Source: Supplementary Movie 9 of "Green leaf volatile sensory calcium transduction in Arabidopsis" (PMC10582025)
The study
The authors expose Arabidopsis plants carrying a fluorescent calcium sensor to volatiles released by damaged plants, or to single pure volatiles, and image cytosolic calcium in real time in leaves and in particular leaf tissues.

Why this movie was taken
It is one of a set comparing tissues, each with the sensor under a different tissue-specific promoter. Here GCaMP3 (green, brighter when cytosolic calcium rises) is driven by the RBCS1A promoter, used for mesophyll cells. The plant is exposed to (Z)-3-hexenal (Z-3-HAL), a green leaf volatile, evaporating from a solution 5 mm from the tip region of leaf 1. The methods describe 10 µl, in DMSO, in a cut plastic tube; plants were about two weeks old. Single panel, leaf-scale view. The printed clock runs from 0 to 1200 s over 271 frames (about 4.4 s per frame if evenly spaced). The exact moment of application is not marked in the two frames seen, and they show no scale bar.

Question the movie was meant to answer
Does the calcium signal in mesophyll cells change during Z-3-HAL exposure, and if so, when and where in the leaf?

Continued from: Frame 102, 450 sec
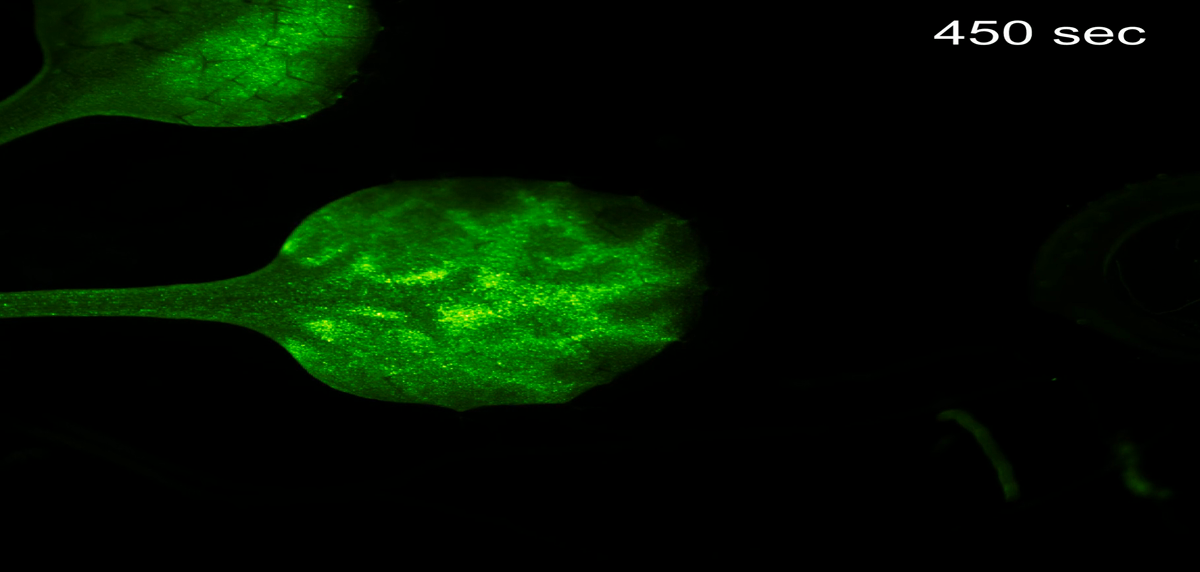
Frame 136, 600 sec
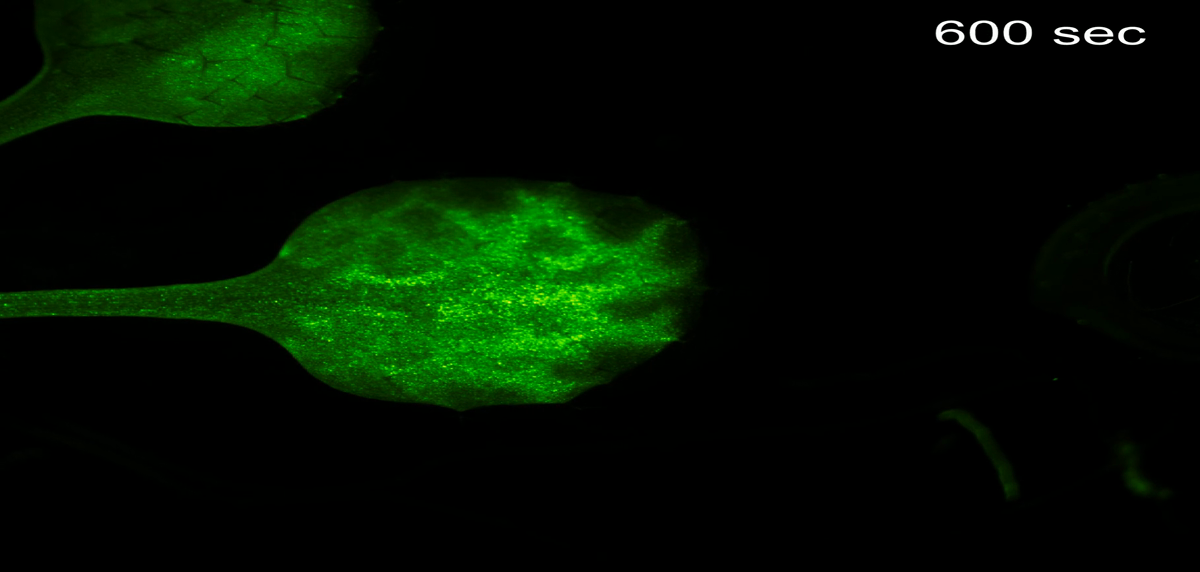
Mesophyll in leaf 1 is splitting further: calcium keeps falling near the petiole and at the margins, while the second rise in the tip half continues. Near the petiole, GCaMP3 fades steadily in the last bright patches, and the late strip beside the midrib dims by about a tenth without ever lengthening, as expected if removal now exceeds influx. In the tip half, a broad speckled zone around the midrib and toward one side brightens slowly over the whole interval, by about a fifth in the two large compartments.

The renewed rise takes minutes where the first took under two, so it probably reflects continued exposure, channels regaining sensitivity, or a secondary signal such as oxidative stress from the reactive aldehyde. The leaf hardly moves, so a focus shift is unlikely to produce it while nearby tissue dims.

At the extreme tip, dim wedges gain sharper edges, so those cells do not join in. They may be desensitised or injured by the highest dose; strong (Z)-3-hexenal vapour does damage Arabidopsis leaves (PMC3340338). Their GCaMP3 signal nevertheless stays above its resting level, so loss of the sensor is not shown.

The neighbouring leaf's mesophyll continues to dim, by about a quarter, with no second rise.

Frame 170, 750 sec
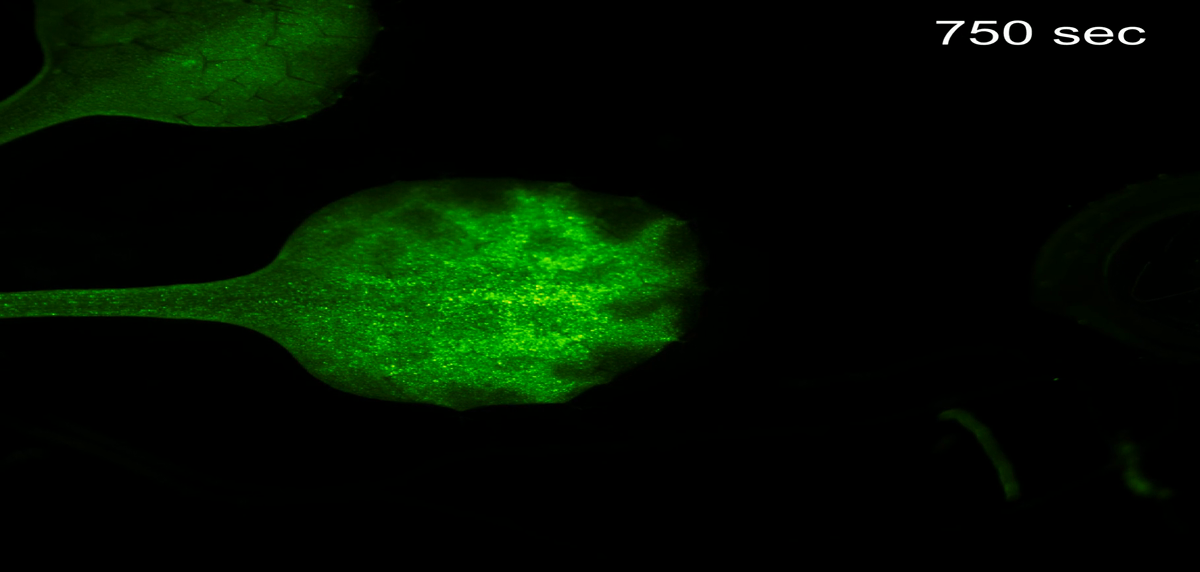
Mesophyll calcium in leaf 1 is settling into slow recovery at the basal margins and a sustained elevation that is still growing along the leaf's centre. Near the petiole and along the side margins GCaMP3 fades, the late strip beside the midrib nearly merges with its surroundings, and small bright spots where the blade margin meets the petiole almost disappear, so calcium removal still exceeds influx there.

In the tip half, GCaMP3 stays high in a broad band across the midrib and edges up by a few percent, while the dim centre of the rounded compartment fills in by about 15%. Tissue along the midrib brightens too and carries the elevation into the basal half. This persistence makes the second rise less likely to be a brief fluctuation; probably a slow leak or renewed influx slightly exceeds the pumps in these cells.

The dim wedges at the tip and margins keep sharp edges and do not rise again. Their signal holds above its resting level, so their cells may have recovered and become desensitised, or be damaged, which calcium imaging alone cannot distinguish.

The neighbouring leaf loses about another quarter, so the sustained phase remains confined to leaf 1, perhaps because it received the larger dose.

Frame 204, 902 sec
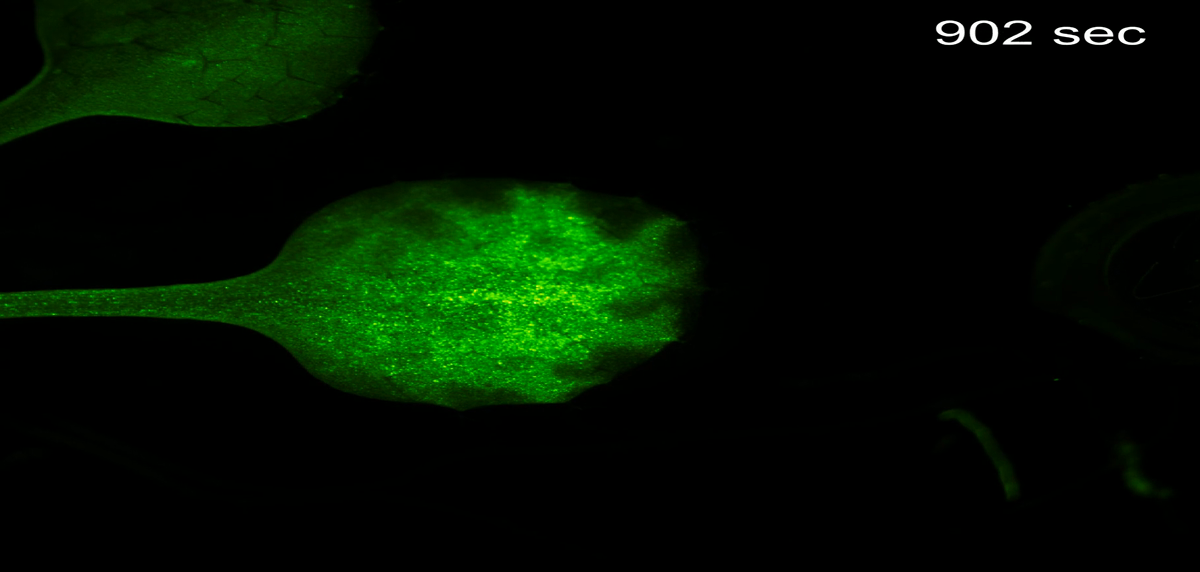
Mesophyll calcium in leaf 1 stays elevated in the middle of the tip half, and the elevation keeps creeping baseward along the midrib. GCaMP3 holds its broad bright band from 750 to 902 s, the dim centre of the rounded compartment gains a little more, and tissue along the midrib in the basal half brightens by about a tenth. Influx probably just balances the pumps in the band and still exceeds them beside the midrib. The slow, even advance could follow delayed volatile uptake in this thicker tissue, or a signal spreading along it.

The streaks at the extreme tip, which had shared the second rise, now begin to fall. Toward the base, mesophyll along the blade margins and at the corners near the petiole also dims, by about 15–20%, and the neighbouring leaf loses a fifth, leaving its vein network visible against a fainter blade. This looks like the tail of recovery. Photobleaching is a poor explanation, since the petiole and midrib do not fade.

The dark wedges at the tip keep their outlines and neither brighten nor spread into the elevated tissue. If these cells are injured, the damage is not visibly expanding, but desensitisation remains equally possible.

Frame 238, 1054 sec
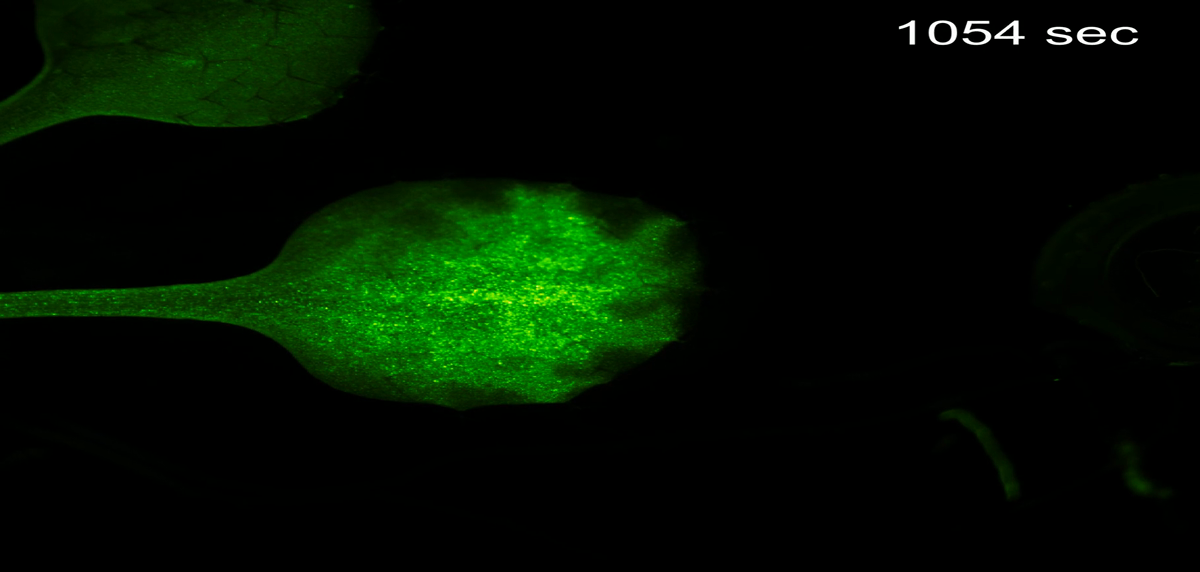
Mesophyll calcium in leaf 1 is still slowly redistributing: tissue along the basal midrib continues to rise while the extreme tip and the margins fall. GCaMP3 stays high in the band across the midrib in the tip half, and brightens by about a tenth along the midrib toward the petiole, including the place of the earlier late strip. No oscillation appears. Cytosolic calcium turns over within seconds to minutes, so holding these levels probably needs continued influx matched by pumps and exchangers, perhaps driven by lingering volatile or oxidative stress. The midrib was already somewhat brighter at rest, which may exaggerate the band there, but its signal is now two to three times that starting level, so more sensor or thicker tissue cannot be the whole cause.

Mesophyll toward the margins dims by about 15%, as does the neighbouring leaf, and the streaks at the tip lose about a tenth, consistent with the end of recovery. The dark wedges at the tip and margins keep their outlines and remain somewhat above their resting signal. Their cells have now shown no renewed response for several minutes, which makes brief desensitisation less likely, but lasting desensitisation and injury remain indistinguishable.

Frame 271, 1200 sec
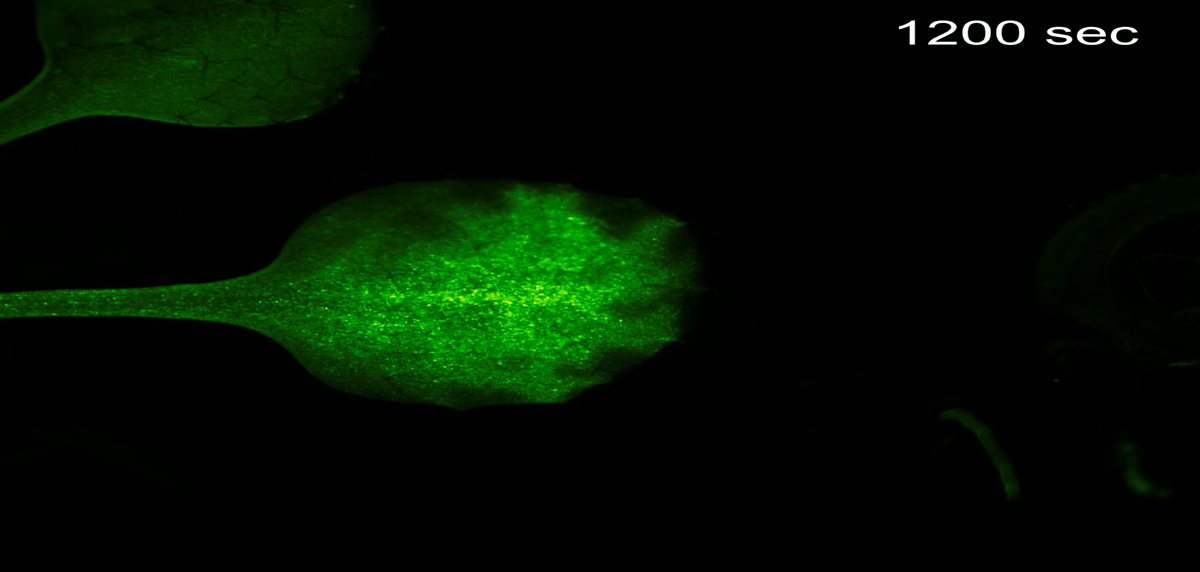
Mesophyll calcium in leaf 1 stays elevated along its centre to the end of the recording, with slow decline elsewhere. The band across the midrib keeps its outline and loses only a few percent, tissue along the basal midrib still edges up, and the blade margins and tip keep dimming. The neighbouring leaf ends almost exactly at its resting brightness. Little bleaching can therefore have occurred, and its response has fully recovered. Leaf 1's band remains several times above rest, so these cells probably still admit calcium, whether because some volatile or its oxidative effects persist or because their pumps are impaired. The dark wedges neither brighten nor spread, and still sit above their resting signal, leaving lasting desensitisation and injury both possible.

Over the whole movie, mesophyll does respond to Z-3-HAL: calcium rises weakly in order from tip to base, then strongly in patches, and recovers in roughly that order. Tissue along veins and the midrib responds later and longer, and a second, sustained rise spreads from the tip half along the midrib. Without a solvent-only control here, the cause rests on the study's other experiments.

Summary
Mesophyll cells hold cytosolic calcium low by pumping it out or into stores, so opening channels raises it quickly. In leaf 1, GCaMP3 begins to rise at the extreme tip at about 35–40 s, and this weak rise crosses the blade in order, reaching the petiole end by about 150 s. Stronger patches appear in the tip half from about 90 s, brighten in place and merge; basal patches form by 174 s and peak at about 275–300 s. The tip peaks near 190 s and recovers while the base still climbs. Tissue along the midrib and vein-like lines lags, then outlasts its surroundings. This fits vapour reaching a threshold dose progressively, probably through stomata, followed by local channel shutoff and calcium removal, though short-range relay is possible. The neighbouring leaf rises later, from 100–130 s, to about three times rest in its outer part near 330 s, then returns to rest. From about 350 s part of leaf 1's tip half rises again; the elevation spreads along the midrib toward the petiole and lasts to 1200 s, while wedges at the tip and margins stay dark.

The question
Yes: mesophyll calcium changes during the exposure, and the movie shows clearly where and in what order. Compared with 0 s, the 174 s frame shows a strong tip-half response with basal patches forming. At 288 s the tip half is fading while basal patches are bright, and at 600 and 1200 s a middle band remains elevated. The cause and latency are answered only partly. Application time is unmarked, so 35–40 s is not a delay after exposure, and no solvent-only control is shown. In the study's companion movie of a leaf separated from its plant, the exposed leaf responds and the others stay quiet, which supports an airborne cause for both leaves here. Single-wavelength GCaMP3 gives relative changes within a region, not calcium concentrations, and the RBCS1A promoter may leave responses in veins or other tissues unseen.

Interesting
First, a graded tip-to-base onset carries sharp-edged patches separated by dark, probably vein, lines. These lines are no dimmer than their surroundings at rest and later outshine them, so they are late, slow responders, not tissue lacking sensor. In a companion cell-scale movie mesophyll cells also light up progressively from one side of the field. Fairly sure of the timing, unsure of the cause; test by mapping veins and stomatal opening in the same leaf, and by closing stomata with abscisic acid.

Second, tissue at the extreme tip brightens early, then forms dark wedges that last to 1200 s. Their signal stays above its resting level, so sensor loss is not shown; the cells could be recovered and desensitised, or injured, since high doses of (Z)-3-hexenal damage Arabidopsis leaves (PMC3340338). Test with a viability dye, a calcium-insensitive fluorescent protein, a dose series, and a later stimulus known to raise calcium.

Third, leaf 1 enters a second, slow, sustained elevation that the neighbouring leaf lacks. It could reflect continued influx, oxidative stress or impaired pumps. Quite sure it occurs, since it reaches several times rest with almost no leaf movement; test with a ratiometric sensor, by removing the volatile at about 300 s, and with a redox sensor.

